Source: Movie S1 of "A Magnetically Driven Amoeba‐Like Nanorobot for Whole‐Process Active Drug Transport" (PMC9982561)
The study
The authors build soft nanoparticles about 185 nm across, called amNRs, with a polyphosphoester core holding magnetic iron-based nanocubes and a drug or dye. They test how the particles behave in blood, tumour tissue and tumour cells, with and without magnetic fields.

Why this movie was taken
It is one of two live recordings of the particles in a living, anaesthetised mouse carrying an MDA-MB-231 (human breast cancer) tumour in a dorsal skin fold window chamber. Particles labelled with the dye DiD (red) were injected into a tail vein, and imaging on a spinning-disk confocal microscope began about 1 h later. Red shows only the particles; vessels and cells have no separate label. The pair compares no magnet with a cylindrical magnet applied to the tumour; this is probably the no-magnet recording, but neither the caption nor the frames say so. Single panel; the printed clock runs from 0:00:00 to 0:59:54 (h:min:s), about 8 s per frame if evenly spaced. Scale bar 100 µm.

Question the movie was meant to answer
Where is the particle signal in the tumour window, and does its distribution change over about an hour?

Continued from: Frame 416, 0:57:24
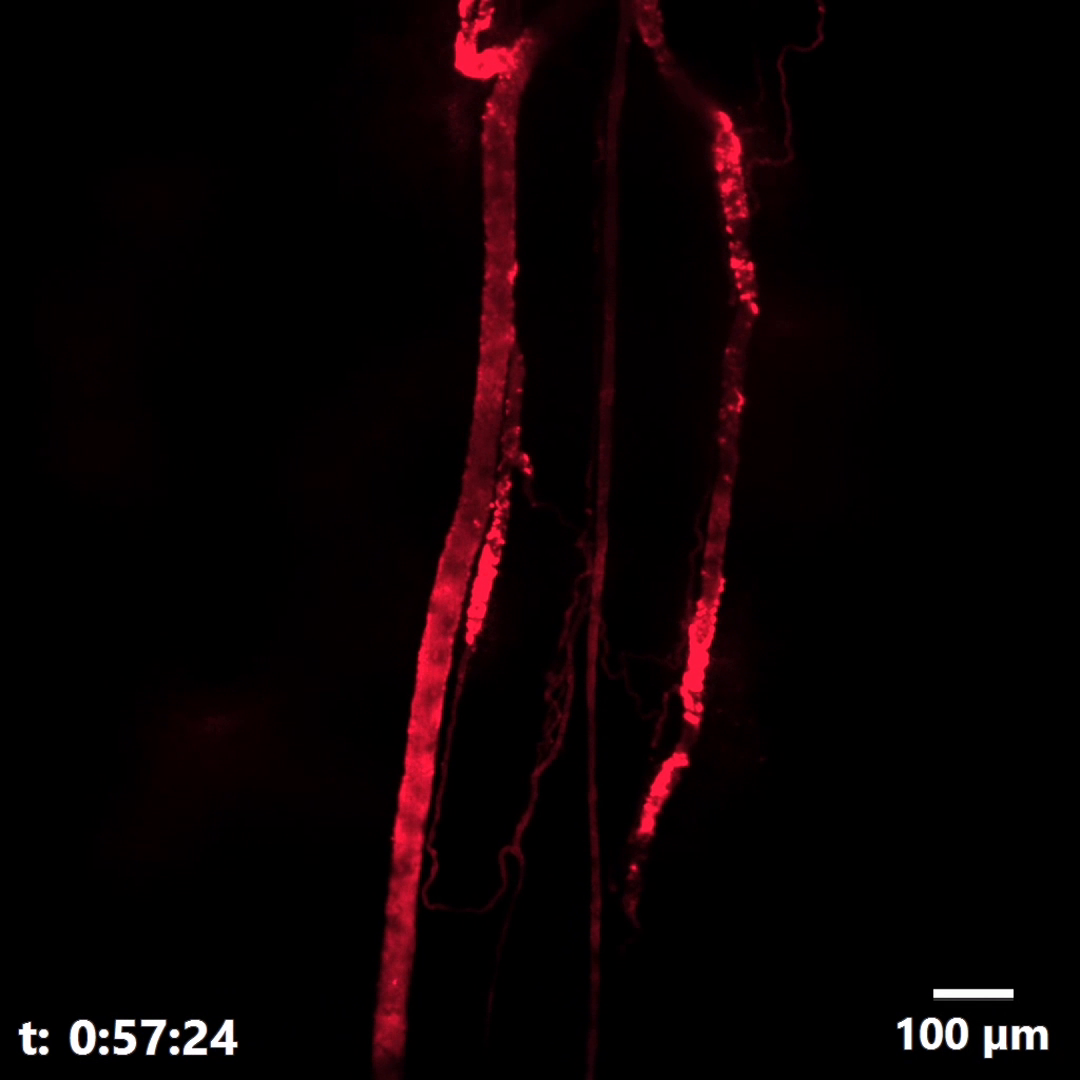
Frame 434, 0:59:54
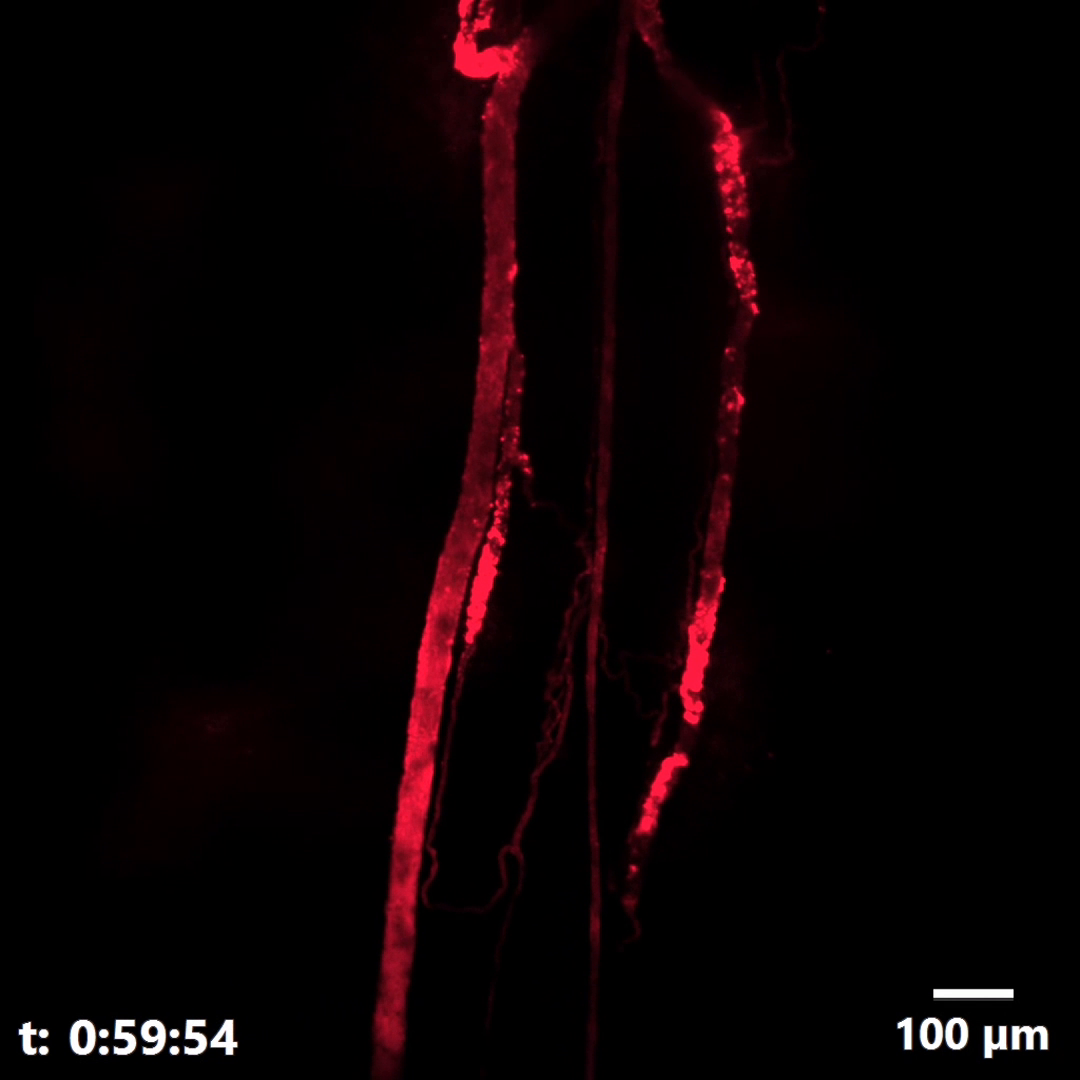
The amNRs end the hour still mostly inside vessels, circulating and held in fixed deposits, but with a slow, faint spread of signal into the tissue. Diffuse haze that was limited to small areas at the start now extends on both sides of the wide vessel and outside the far vessel, over roughly ten times the area, although it remains far dimmer than the vessels. Particles or released dye entering tissue would explain its steady rise; the absence of a distinct plume argues against a single large leak.

The wide vessel still carries particles about two hours after injection, so clearance by liver and spleen remains incomplete. The far vessel's tapering end now resolves into a thin, hooked, capillary-calibre tube. Like the side channel, this vessel seems to widen from a capillary into a grain-packed segment, supporting a postcapillary venule where wall-bound phagocytes or endothelium probably retain particles. Flow direction remains unseen.

Grains keep their order without further growth in these last minutes. Both spots outside the far vessel persist faintly, and the nearer has travelled about 35 µm outward since it emerged. They are probably particle-laden cells migrating through the tissue, a second and sparser route of spread.

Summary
Blood carries amNRs through a branching network in the tumour window, while fixed grains, probably particle-laden phagocytes or endothelial cells, or stalled aggregates, retain some of them. The straight vessel may be an arteriole; capillaries link it to the grain-packed side channel and far vessel, probably postcapillary venules. Flow direction was never seen, and the straight and far vessels also seem to meet at their upper ends.

At 0:00:00 DiD already outlines vessels and grains. The far vessel's lower row fills by about 0:20, the side channel's lower grains merge by 0:30, and from 0:43 to 0:50 grains appear in its smooth upper part and midway along the far vessel. Much of this persists, so a slow gain is probable, although focus contributes.

The upper wide vessel and straight vessel lose about 40% or more of their signal in the first 14 minutes, then level off or partly recover. Steady clearance would not stop so abruptly, so focal drift probably contributes. Later fades and recoveries are mostly frame-to-frame flicker as tissue moves by about 2 µm.

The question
Most particle signal lies within vessels throughout, as blood pool and fixed grains. Its distribution changes slowly: deposits extend, and faint diffuse signal outside the vessels spreads from about 0.03 to 0.35 mm². This haze rises at separate sites, mostly without following the focal flicker, so slow escape of particles or dye is likely, though deeper signal, scattered light or a display offset could add to it. It stays far dimmer than the vessels. In the study's companion recording, tissue signal instead climbs from about 0:20 until it nearly fills the field. That contrast would fit magnet-driven entry if the companion had the magnet, but neither is labelled, there is one recording of each, and the companion's vessels also blur.

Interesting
1. Dark, cell-sized gaps in the wide vessel persist for minutes and creep at about 4 to 8 µm per minute, in both directions. Passing or rolling cells could not. They are probably leukocytes crawling on the wall; patrolling monocytes crawl at about 9 to 17 µm per minute in venules (PMC5742122). I am confident of the movement, less of the cell type. Labelled monocytes and neutrophils would test it.

2. Tiny bright spots 75 to 150 µm outside the far vessel move about 4 to 7 µm per minute, and a bright body lodges in a capillary for about ten minutes before vanishing near 0:40:36. Particle-laden phagocytes would explain these; leukocytes carry nanoparticles into tissue in another breast tumour model (PMC10674452). I am moderately sure. Cell labels or phagocyte depletion would help.

3. Retention is patchy: grains pack the coiled vessel, side channel and far vessel, whereas the wide vessel has few. Slow flow, adherent leukocytes or local endothelial differences could explain this. I am confident of the pattern, not the cause. Labelling endothelium and measuring flow would test it.

